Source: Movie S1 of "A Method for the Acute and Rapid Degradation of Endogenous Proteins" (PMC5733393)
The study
TRIM21 is a cytosolic antibody receptor (it binds the Fc part of antibodies) and an E3 ubiquitin ligase. The authors supply cells with extra TRIM21, introduce an antibody against a chosen protein, and ask what happens to that protein.

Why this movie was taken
It is the proof-of-principle test in cultured cells. A live NIH 3T3 mouse fibroblast overexpresses free GFP (the antibody's target) and mCherry-TRIM21, and is microinjected into the cytoplasm with rabbit anti-GFP antibody. Three panels show the same cell: left, GFP (grey); middle, mCherry-TRIM21 (grey); right, merge with GFP green and TRIM21 magenta. Confocal imaging at 37°C; 7 z sections 1 µm apart were taken at each time point, every 5 min after injection. Whether the movie shows one section or a projection is not stated. The printed clock runs from 0 min (just before injection) to 80 min. No scale bar is visible in the frames seen.

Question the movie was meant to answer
After the antibody is injected, do the amount and distribution of GFP and of TRIM21 in the cell change, and if so how, when and where?

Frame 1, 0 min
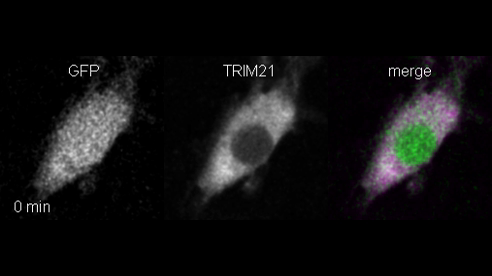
This fibroblast holds a target and the machinery to destroy it, but not yet the antibody that would connect them. Free GFP has no partner here and, at about 27 kDa, is small enough to diffuse through nuclear pores, so it fills nucleus and cytoplasm at similar levels, with no visible nuclear boundary. Its fine graininess is probably detector noise rather than structure. mCherry-TRIM21 is spread through the cytoplasm but largely excluded from the nucleus, which stands out as a dark oval; TRIM21 is known to dimerise, and with its mCherry tags the complex is probably too large to enter passively.

From other work, TRIM21 normally detects antibody-coated viruses that reach the cytosol: its PRYSPRY domain grips the Fc, clustering activates its RING domain, and ubiquitination sends the complex to the proteasome. Injected anti-GFP IgG, about 150 kDa, should likewise stay in the cytoplasm. The test is whether it can recruit TRIM21 to GFP and remove it, and whether the nuclear pool is lost too, as it could be if GFP keeps diffusing out into the cytoplasm.

Neither protein forms obvious clusters, so the cell appears to be at its resting baseline: TRIM21 is abundant, yet GFP persists beside it.

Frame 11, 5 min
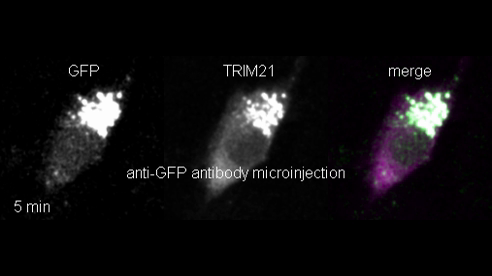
Within five minutes of injection, the antibody has linked the two proteins. GFP has condensed into a dense mass of puncta on one side of the nucleus, and TRIM21 has gathered into the same puncta. Bivalent IgG probably cross-links GFP while its Fc recruits TRIM21 dimers, building large complexes that barely diffuse. They may be concentrated there because the needle delivered antibody there, although transport toward the cell centre is also possible; only a few faint GFP spots lie at the opposite end.

Diffuse GFP has dropped by about 70% in the nucleus as well as the cytoplasm, though no puncta are evident inside the nucleus. This fits nuclear GFP diffusing out through the pores and being trapped by cytoplasmic antibody.

Recruitment also draws heavily on free TRIM21: its diffuse signal in the cytoplasm away from the clump falls by roughly a third, while the weak signal over the nucleus does not fall. A focus shift or bleaching should have dimmed both, so the cytoplasmic pool has probably moved into the complexes. Most of it still remains diffuse, so the pool is not exhausted.

This is capture, not yet proof of destruction: the puncta are saturated, so total GFP cannot be judged, and GFP could be relocated rather than degraded.

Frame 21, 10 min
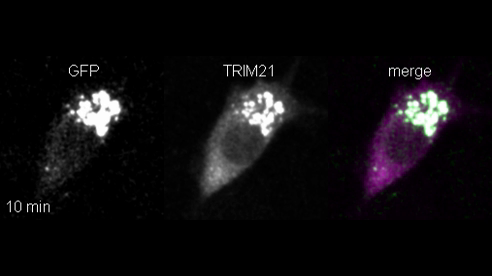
The cell is still sweeping up free GFP, and the complexes are coarsening. Nuclear GFP has fallen by more than half again in five minutes, and the nucleus is now dimmer than the cytoplasm beside it, where at 5 min it was about as bright. The amount lost is smaller than before only because less is left; proportionally the nucleus is draining almost as fast. That is what steady diffusion through the pores into an antibody-containing cytoplasm should produce, and it implies that free binding sites still remain.

Beside the nucleus, the crowded puncta have become fewer, larger clumps with gaps between them, in both GFP and TRIM21. Cross-linked complexes probably stick and merge when they meet. The gaps could also reflect the first degradation, but with the clumps still saturated, the smaller bright area does not separate compaction from loss.

The clumps remain on the same side of the nucleus, consistent with poorly mobile complexes. TRIM21 also stays plentiful in the surrounding cytoplasm, no dimmer than at 5 min, so its supply does not appear limiting. Its signal now extends further around the clumps, which probably reflects the cell spreading or changing shape after injection.

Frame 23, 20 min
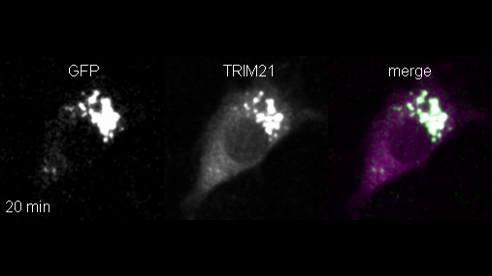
The cell has now almost emptied its nucleus of GFP, although the antibody should still be confined to the cytoplasm. At 10 min a faint haze crossed the nucleus; now the nucleus is near background while a weak signal persists in the cytoplasm around it. That supports the diffuse-out-and-trap explanation. The cytoplasmic remnant is probably small antibody-GFP complexes, too large to enter the nucleus, though autofluorescence could contribute.

The complexes are also starting to occupy less of the cell. The cluster's outlying part has thinned into separate puncta, while the rest forms a tighter mass, and the TRIM21-positive area shrinks with it. Merging explains some of this, but early proteasomal degradation is increasingly plausible: the diffuse GFP does not recover, so the complexes are not simply dissolving. Saturation and possible movement out of focus still prevent proof.

Diffuse TRIM21 looks somewhat dimmer at the far end, where the cell is extending a process, so thinning could explain this as well as consumption; plenty remains.

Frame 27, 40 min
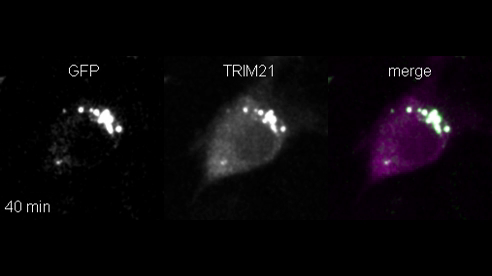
The cell now appears to be destroying the complexes, not just packing them. Over these 20 minutes the main GFP mass beside the nucleus shrinks to about two fifths of its area, even as some neighbouring puncta seem to join it, and outlying puncta become fewer. The clearest case is a lone punctum at the edge of the cytoplasm, well away from the mass: between 30 and 40 min it loses about two thirds of its GFP and half of its TRIM21 without meeting another punctum, which compaction cannot explain. GFP does not reappear in the nucleus or cytoplasm, so release of free, fluorescent GFP is an unlikely cause. TRIM21 puncta shrink in step; in other work, TRIM21, antibody and target are degraded together (PMC10105713). Proteasomes probably work gradually on these aggregates, making removal slower than capture. Merging also continues: at the far end of the cell, a pair of small puncta gives way to one brighter spot containing both proteins.

The cell has retracted its long process and become more compact. A thicker cell could hide some puncta out of focus, and saturation still prevents measuring the loss from the main mass. Diffuse TRIM21 remains plentiful, so its supply is still not exhausted.

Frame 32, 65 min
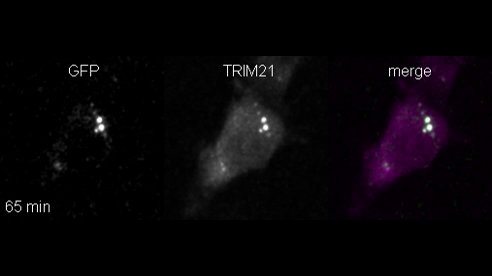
The cell is now clearing the complexes, and destruction has become the best explanation. The main mass beside the nucleus shrinks steadily over these 25 minutes and breaks up into two compact puncta and a smaller one. More telling, separate puncta on either side of it grow smaller and dimmer step by step, without appearing to merge into it, until they are faint or gone. Compaction cannot explain that, and the gradual fading of several puncta argues against focus drift alone.

TRIM21 disappears from the same puncta while its diffuse pool dims far less, so general mCherry bleaching is unlikely. Acid quenching in lysosomes should spare mCherry more than GFP, so this joint loss better fits TRIM21 being degraded with its cargo, probably by proteasomes, although no inhibitor tests that here.

The nucleus stays empty of GFP, so any new synthesis is being outpaced or captured. The fibroblast keeps changing shape, suggesting it tolerates the clearance.

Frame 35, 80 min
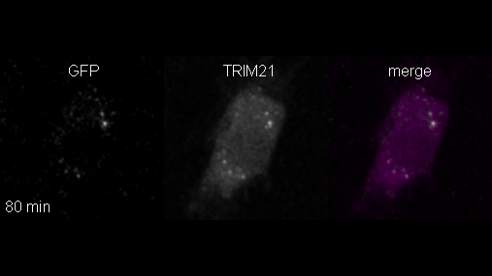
The cell is now dismantling its last large complexes, and clearance of GFP is nearly complete. The two compact puncta beside the nucleus dim and shrink step by step without merging, the outer one fading faster. The outer one drops out of saturation by 75 min and both are unsaturated at 80 min, so their final loss of brightness can be read more directly than before. GFP does not reappear in the nucleus, which argues against the complexes simply releasing it.

TRIM21 fades from these puncta too, while its diffuse cytoplasmic pool dims by only about a fifth, supporting its consumption with the cargo. Over the nucleus the TRIM21 signal holds steady, so the nucleus becomes hard to tell apart mainly because the cytoplasm has dimmed to match it. At the far end, the cluster gives way to several small, separate puncta, some with little GFP relative to TRIM21. They may be remnants of broken-up aggregates whose GFP is mostly gone.

Overall, capture took minutes and removal about an hour, and the nuclear pool was lost through the cytoplasm. Proteasomal degradation remains the likeliest cause, but inhibitor and no-TRIM21 controls would be needed to prove it. The fibroblast is still changing shape, with no obvious sign of dying.

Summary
Injected antibody connects a target to TRIM21, which binds the antibody's Fc and, from other work, ubiquitinates the complex for proteasomal degradation. At 0 min, free GFP filled nucleus and cytoplasm, while TRIM21 was diffuse and mostly cytoplasmic; the two coexisted without clustering. By 5 min, GFP and TRIM21 had condensed into shared puncta beside the nucleus, probably because bivalent antibody cross-linked them. Diffuse GFP fell by about 70% throughout the cell and diffuse cytoplasmic TRIM21 by about a third. The nucleus then kept losing roughly 60 to 70% of its remaining GFP every 5 min and was nearly empty by 20 min, probably because GFP diffused out and was trapped by cytoplasmic antibody.

Removal was slower. The puncta coarsened by 10 min, then the main mass shrank to about two fifths of its area between 20 and 40 min, while a lone punctum faded in place. By 65 min two compact puncta and a smaller one dominated, as neighbours faded without visibly merging. By 80 min only dim puncta and a faint cytoplasmic GFP signal remained. TRIM21 left the puncta alongside GFP, while a dimmer diffuse pool persisted. The fibroblast changed shape but showed no obvious sign of dying.

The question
Yes, both proteins change. GFP moves from a diffuse whole-cell distribution into cytoplasmic puncta by 5 min, its nuclear signal is nearly gone by 20 min, and almost all its fluorescence is lost by 80 min. TRIM21 joins those puncta and disappears with them; its diffuse cytoplasmic signal falls early and ends at about half its starting level, while the weak signal over the nucleus stays nearly constant.

The movie answers clearly for distribution (0, 5, 10 and 20 min), for the diffuse pools, and for near-complete final GFP loss (65 and 80 min). It answers only partly for total amounts over time, because early puncta are saturated, and for mechanism. Degradation fits best: in zebrafish embryos, EGFP given anti-EGFP and TRIM21 had a half-life of 16 min and was spared by a proteasome inhibitor (PMC6343325). But one cell without control-antibody, no-TRIM21 or inhibitor comparisons cannot prove it, and because TRIM21 can also direct virus particles to autophagy (PMC7619466), such large aggregates might partly go that way.

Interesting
1. The nucleus becomes less distinct in the TRIM21 channel, from a dark oval at 0 min to nearly uniform signal at 80 min. The signal over the nucleus does not rise; the cytoplasm roughly halves to meet it. So net entry is not needed to explain the change, and a small nuclear pool of TRIM21, or a tagged fragment, may escape because antibody stays in the cytoplasm. Confidence is fairly high for cytoplasmic loss, low for a protected nuclear pool, since cell thickness changes. Test with a nuclear marker, full z stacks and blots of nuclear fractions.

2. Nuclear GFP disappears without evident nuclear puncta, at a nearly constant proportional rate, and from 10 min the nucleus is dimmer than the cytoplasm beside it. This suggests that cytoplasmic antibody can drain a mobile nuclear pool. Confidence is fairly high. Test with GFP anchored to histone, which should resist, and with labelled antibody to confirm that it stays cytoplasmic.

3. At 80 min, several puncta at the far end hold TRIM21 with about half as much GFP, relative to TRIM21, as the last pair beside the nucleus. GFP may be destroyed or unfolded before TRIM21 is removed, or these may be separate TRIM21 bodies. Confidence is low, since GFP is near background. Test by tracking labelled antibody, ubiquitin and proteasomes at unsaturated exposure, with and without a proteasome inhibitor.

